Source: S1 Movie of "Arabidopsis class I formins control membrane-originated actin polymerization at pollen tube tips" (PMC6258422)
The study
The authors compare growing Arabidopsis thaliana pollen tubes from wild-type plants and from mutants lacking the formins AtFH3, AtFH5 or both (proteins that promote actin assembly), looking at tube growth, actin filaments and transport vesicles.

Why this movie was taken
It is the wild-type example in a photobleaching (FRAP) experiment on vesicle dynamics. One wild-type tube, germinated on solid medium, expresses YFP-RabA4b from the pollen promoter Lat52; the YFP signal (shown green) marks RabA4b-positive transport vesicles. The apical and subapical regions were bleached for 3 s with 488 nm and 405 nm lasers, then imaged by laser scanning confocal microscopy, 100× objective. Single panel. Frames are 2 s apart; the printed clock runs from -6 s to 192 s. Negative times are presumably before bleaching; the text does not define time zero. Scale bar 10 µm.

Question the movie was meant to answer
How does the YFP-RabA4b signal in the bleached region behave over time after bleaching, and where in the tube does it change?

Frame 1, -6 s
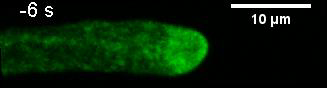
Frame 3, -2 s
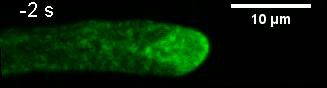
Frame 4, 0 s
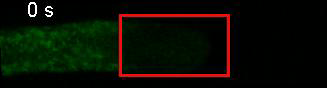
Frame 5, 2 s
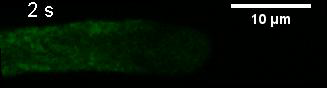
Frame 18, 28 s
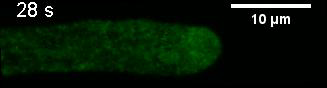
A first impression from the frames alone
The pool compacts, then releases a tail, and this cycle seems to slip against the growth pulses. Seen: a compact cap with a fairly sharp rear border comes shortly before a trailing tail several times (-6 s then -4/-2 s; 44-46 s then 50 s; about 88 s then 94-98 s; 124 s then 128 s; 162 s then 166 s). Growth peaks, from the notes, lie near 36, 82, 134 and 180 s. The compact states fall roughly 10 s and 6 s after the first two peaks, but roughly 10 s and 18 s before the last two. Inference: the rear of the pool may behave as a fill-and-overflow system with its own rhythm, not driven directly by the growth cycle. The alternative is a tail 10-20 s after every growth peak (50, 98, 154, 192 s) plus extra tails near 132 and 178 s. The two readings make different predictions. I know of no standard description of pool release as a separate oscillation.

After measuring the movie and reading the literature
Vesicle tail may follow growth pulses
The vesicle cloud at one pollen tube's tip does tighten and spill backward, and two of four growth surges were clearly followed by a spill about 16 seconds later, but the link is statistically weak and the movie gives no good evidence for a separate rhythm.

A pollen tube tip holds a cloud of secretory vesicles; its rear border is where vesicles stop being held and stream back. The first reader saw the cloud tighten, then release a tail, and suggested a rhythm of its own that slips against growth.

What is against: the needed test, ten or more cycles in an unbleached wild-type tube, cannot be run. There is one wild-type tube with four main growth pulses. The reader's compact frames are not special depth minima and their border is not sharper. A low before a high is found in any fluctuating trace.

What is seen: the border moves and tails form. Signal 6-9 µm behind the tip, relative to the cap, peaks at 74, 98 and 150 s and rises again at the end. The reader's tail frames exceed the compact ones (p = 0.013), though these were picked by eye.

Growth peaks lie near 36, 81, 133 and 180 s. A clear tail follows 2 of the 4, at about 16-17 s. The 36 s pulse shows no rise in the main measure, and the 180 s pulse is cut off. The best full-record lag is 12-20 s in 81 of 81 settings, but only 27 reach p < 0.05, and none of 27 after shank subtraction. Independent windows give 16 and 14 s after 90 s, with high correlation, but about 34 s with weak correlation at 40-88 s, while the bleached zone was still refilling. An extra tail at 68-76 s also does not fit. So a growth-locked tail is the best reading at about 45%, with irregular streaming close behind. The lag grows with distance from the tip, which suits rearward movement; the cause is untested.

The slip itself is not supported: after 90 s the lag does not drift, and the early mismatch is weak and confounded by bleach recovery. Three mutant tubes show changing pools but none significant coupling.

The paper's Fig 3D shows the long tail at 150 s between compact caps, without comment; Fig 3C plots apical fluctuation without growth. The passages read analyse neither cycle nor phase. Opened papers cover oscillating Arabidopsis growth, the actin barrier and secretion timing in lily. Parton et al. 2001, whose title links the apical vesicle accumulation to growth rate, was not opened.

Verdict: ordinary pool dynamics in one tube, perhaps following growth; an independent oscillator is unlikely (about 6%).

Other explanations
1) Irregular rearward streaming with no fixed relation to growth. For: 1-4 s streaks at 128, 166 and 172 s; median surrogate p 0.075; three-pulse test not special; three mutants uncoupled. Against: strong, similar lags after 90 s; lag ordered with distance. Probability about 0.37.
2) Independent fill-and-overflow oscillator slipping against growth (first reader). For: extra 68-76 s tail; trough delays vary (2-12 s after the first two pulses; 116-120 and 158-170 s later); early lag differs from later ones. Against: the early difference coincides with bleach recovery and has a weak correlation; lag does not drift after 90 s; compact states not reproduced as minima; no clear second period in the autocorrelation. A real test needs at least 10 cycles in an unbleached tube and cannot be run here. Probability about 0.06.
3) Bleach recovery, focus or tip-frame geometry. For: cap signal rises until about 80-100 s; the tube narrows ahead of a fixed bulge; focus cannot be checked. Against: no duplicate frames, almost no saturation; fluctuation continues on the plateau; a tail is also seen before bleaching. Probability about 0.12.

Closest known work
Nearest opened: PMC5853864 (passages), Arabidopsis growth oscillation methods; cites Parton et al. 2001 for membrane trafficking among oscillating processes. Same: oscillating growth in Arabidopsis tubes. Different: no vesicle pool measurement in the passages read.
PMC7744591 (opened, passages): fine inner actin filaments act as a barrier to backward movement and give the V shape; no timing.
PMC5371762 (opened, passages): in oscillating lily tubes secretion anticipates growth; no rear tail.
PMC5293803 (opened, passages): review; says the influence of growth oscillation on spatial organisation of apical traffic is not understood.
PMC4844360 (opened, passages): inverted cone and reverse-fountain streaming.
PMC6092427 (abstract only): lily oscillation wavelength.
NOT opened (not found in the open collection): Parton et al. 2001, J Cell Sci 114:2685, 'Dynamics of the apical vesicle accumulation and the rate of growth are related in individual pollen tubes'; by title the closest precedent.
Left as new: at most a tentative 14-18 s delay of a RabA4b tail in one Arabidopsis tube.

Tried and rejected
Reference 10.6-16 µm behind the tip: contaminated by tail and unstable after bleach. A check failed on an outline fit. Shank-subtracted tail: different late peak (136 s) and no significance. Border sharpness does not separate compact from tail frames. Overlapping-window lag stability did not hold in the 40-88 s window. Early mutant tracking fails in dark frames of S2 and S4, so t >= 60 s was used. The 0 s frame was interpolated; speed peaks before 20 s in a check are tracking errors.

